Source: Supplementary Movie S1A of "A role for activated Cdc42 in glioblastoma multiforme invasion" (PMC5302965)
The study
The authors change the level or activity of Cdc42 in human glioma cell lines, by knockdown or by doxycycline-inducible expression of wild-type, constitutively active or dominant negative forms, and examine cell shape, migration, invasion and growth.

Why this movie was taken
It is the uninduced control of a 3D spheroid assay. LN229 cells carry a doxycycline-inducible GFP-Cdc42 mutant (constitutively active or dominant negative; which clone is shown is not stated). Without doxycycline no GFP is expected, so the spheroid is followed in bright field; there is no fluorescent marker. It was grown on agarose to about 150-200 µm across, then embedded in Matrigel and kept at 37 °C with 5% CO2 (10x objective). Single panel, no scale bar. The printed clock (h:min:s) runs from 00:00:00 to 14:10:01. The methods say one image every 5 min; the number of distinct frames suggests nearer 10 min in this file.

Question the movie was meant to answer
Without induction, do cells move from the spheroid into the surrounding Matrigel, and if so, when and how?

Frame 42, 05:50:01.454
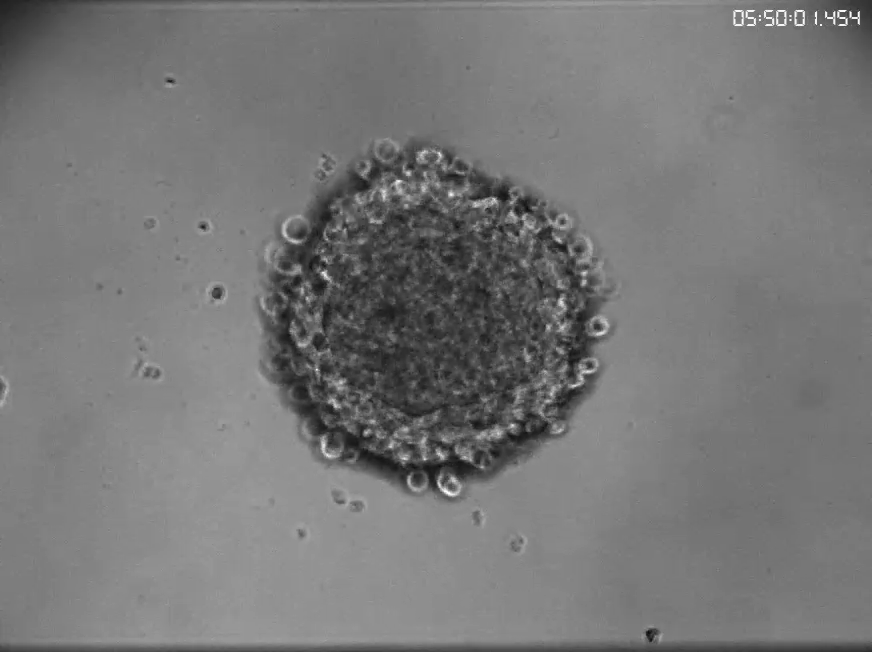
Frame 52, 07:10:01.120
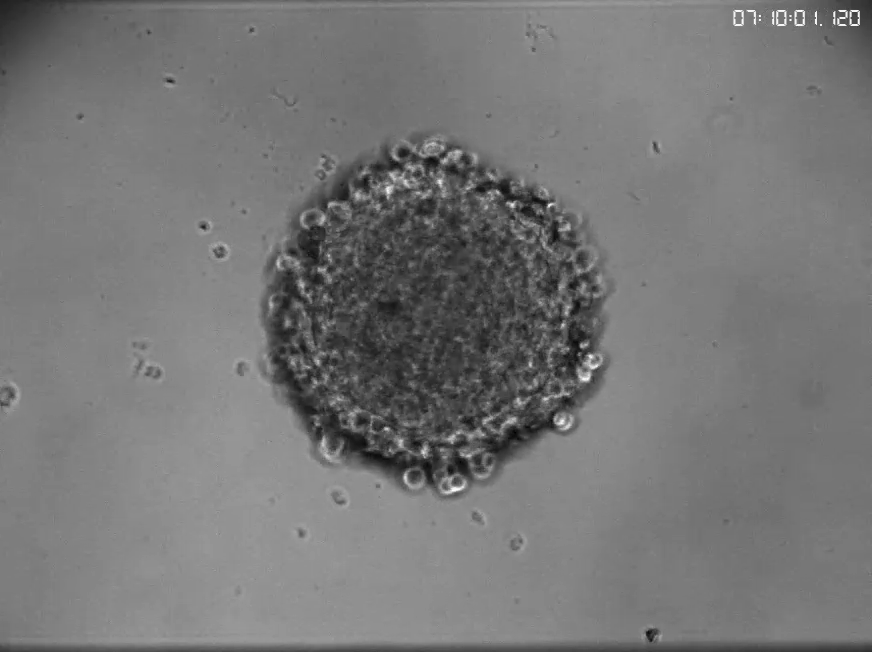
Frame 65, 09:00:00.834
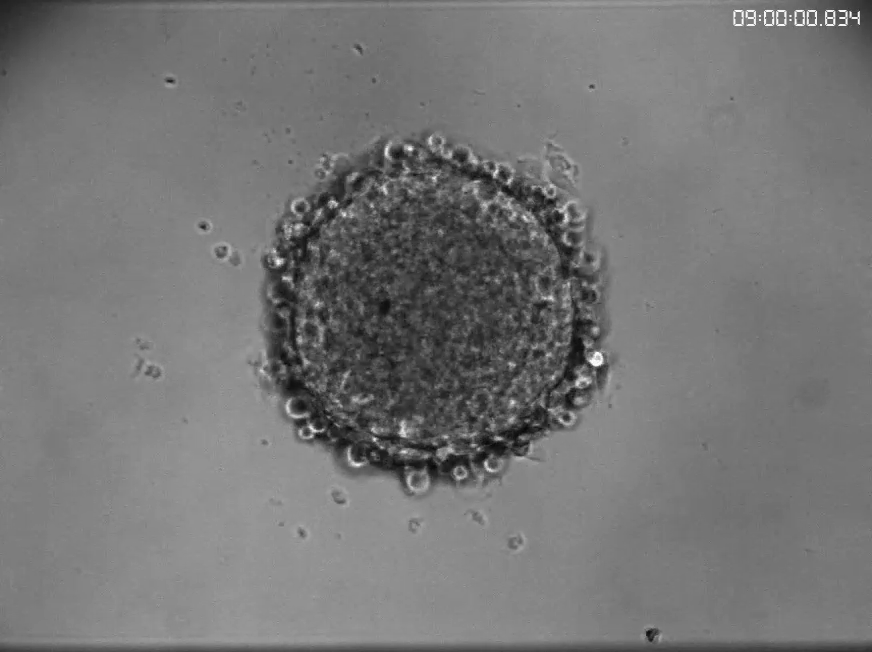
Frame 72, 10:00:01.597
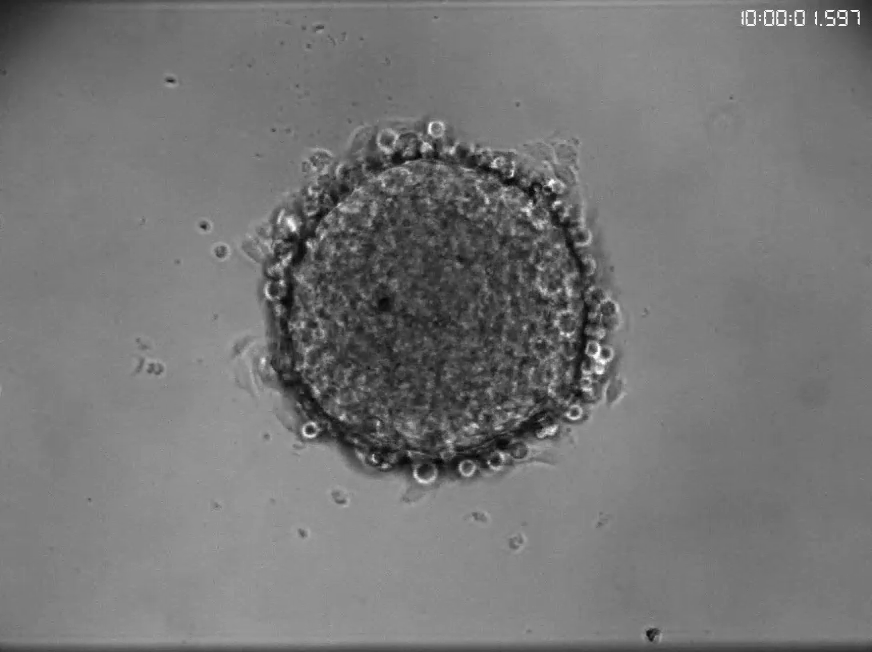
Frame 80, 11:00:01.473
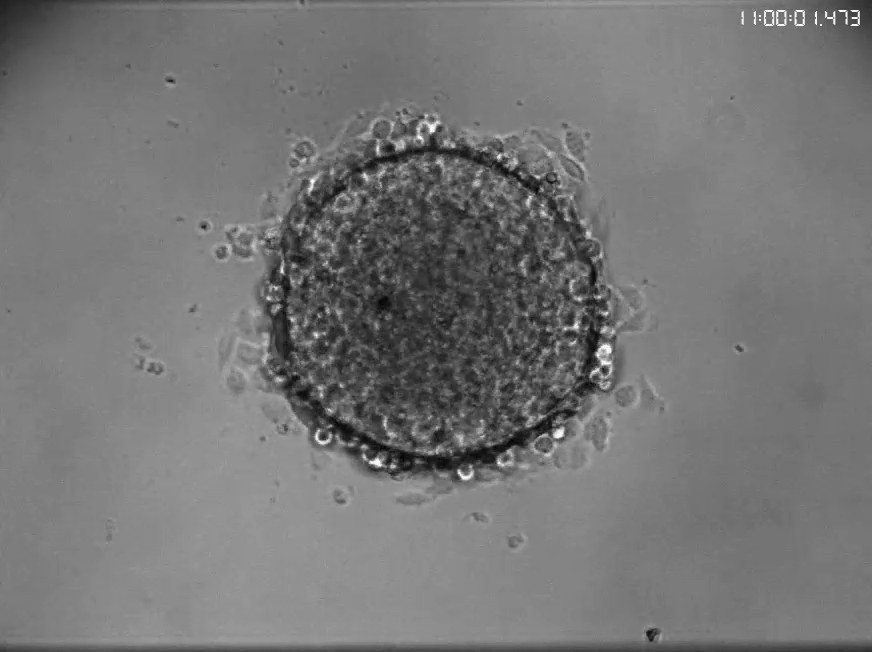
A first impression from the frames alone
A circular boundary inside the mass appears to expand outward and become its smooth dark edge. Seen: by about 5:40 a curved line separates a dark inner disc from the bright outer cells. The disc looks larger at 8:00, is rimmed by a nearly complete smooth dark edge at 9:00, and is larger still at 11:00, while the coat of round cells outside it thins. By eye the disc diameter grows by roughly a fifth between 5:50 and 9:00. The notes treated the sharper core at 5:50 and the dark edge at 8:00-9:00 as separate changes; they may be one continuous expansion. Inference: this could be a growing footprint where the spheroid settles on and wets a firm surface, a cohesive core absorbing its loose coat, or an optical section sliding toward the widest part of a sphere. Flat outgrowth begins as this boundary nears the rim, so a spreading contact zone might be what starts the outgrowth.

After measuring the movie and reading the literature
Tumour ball may press a growing footprint underneath
In one untreated control movie, a thin circular line expands steadily beneath a ball of brain-tumour cells and reaches its edge at about 8-10 hours, near the time flat cells crawl out, which suggests, but does not prove, that the ball is sticking to and spreading over a surface below it as well as, or before, entering the gel.

The decisive tests, a side view or a z-stack of the underside, are not in the released files, and the one causal test that could be run came out against the idea that the footprint starts outgrowth. What follows concerns one spheroid.

A glioma spheroid in Matrigel is expected to send cells into the gel. In this control something else seems to happen first. A thin, smooth, nearly circular dark line, visible from about 5 h, moves outward beneath the bright coat of round cells. Fitted radius grows from 81 px at 3.5 h to 120 at 7 h and 146 at 10 h. Once static texture is removed, outward motion wins in 24 of 24 sectors, at a median 11 px/h, though only 6-7 px/h in six. The sharper core at 5:50 and the dark edge at 8-9 h are therefore one expansion, of about a third between 5:50 and 9:00.

The cells barely move as the line passes: texture drifts out at 1-3 px/h, so a growing core is unlikely. Field debris shows no large focus change, but it sharpens slightly around frames 34-39, close to when the line becomes visible. After joining the rim the dark edge keeps moving out in most sectors by eye, yet it does not pass the former outer extent of the coat. The dish had a glass floor. The best reading is a widening contact zone, about 68% likely. A ball sinking slowly through the focal plane, about 18%, is not excluded. Which surface it touches is unknown.

Does contact start the outgrowth? The line reaches the rim at 8.3-10.5 h; flat outgrowth follows in 19 of 24 sectors and precedes in 5, median lag 0.6 h. But sectors reached earlier do not reliably sprout earlier (rho 0.24, rotation p 0.13). A noisier measure put outgrowth 1.6-1.7 h before arrival, and the first flat cells slightly precede local arrival. The causal claim is unsupported.

The paper gives about 10 h as the control's time to invasion and, in the passages read, mentions no contact or spreading. Figure 5B shows the 6 h disc without comment. The other two movies are fluorescence only, so repetition is untestable. Spheroid wetting is well known, nearest in PMC12442610, where contact area was followed from below (also 31, 32, 36). What remains new is only the setting: a nominal 3D invasion control whose outgrowth coincides roughly with completion of a probable footprint.

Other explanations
(1) Optical section moving towards the widest part of the sphere (slow sinking or slight focus drift): about 0.18. For: coat cells sharpen with time; small debris sharpening around frames 34-39; the final edge does not exceed the former outer coat extent. Against: field debris shows no large change, and the same inner texture stays in view for hours instead of being replaced. Not excluded.
(2) Cohesive core growing or absorbing its loose coat: about 0.06. For: the coat thins, and texture does drift out slowly. Against: the line is 4-10 times faster than texture on its way.
(3) Gel edge or fluid gap receding around the spheroid: about 0.06. For: would also look smooth and circular. Against: no such line is seen outside the mass; not tested directly.
(4) Processing artefact (repeated frames, Volocity compilation of stacks): about 0.02. Methods mention stacks; repeats are exact pauses and cannot make a moving line.

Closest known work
Nearest: PMC12442610 (opened in passages): breast cancer spheroids wetting a fibronectin-coated substrate; contact area from below with power laws (area exponent 2/3 early, about 1 later) and side views. Same: contact area growing as the spheroid flattens, then monolayer. Differs: deliberate deposition on an adhesive surface, breast cells.
PMC11820107 (opened in passages): DU 145 spheroids on a dish, bottom and side views; height falls and contact angle changes as cells migrate out. Differs: no line followed beneath the body in the passages read.
PMC5691206 (opened in passages): S180 aggregates on fibronectin glass in bright field; film expanding around an aggregate. Differs: film outside the aggregate, not an edge beneath it.
PMC11696905 (opened in passages): MCF7 spheroids spreading on collagen gel, contact angle as readout of wetting.
Left as new: only the setting - a probable footprint edge, visible in bright field, in a nominally 3D Matrigel invasion control of glioma cells. Ten title-and-abstract searches found no paper describing that.

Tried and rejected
A first line search with static texture left in gave mixed speeds; removing a running median fixed this. Three marks first chosen for the focus test did not move while the spheroid shifted in the first 50 min, so they may lie on the optics and were replaced with field debris. Texture-based onset of outgrowth put onset before arrival and triggered early, probably on round cells and debris; mask extent replaced it; neither correlates with arrival. Wetting-law fits were inconclusive. The footprint centre lies about 20 px from the body centre early and converges later, but early fits are loose, so no claim is made. The line search was not specific on the fluorescent movies. The edge's advance after joining the rim was judged by eye and not measured.

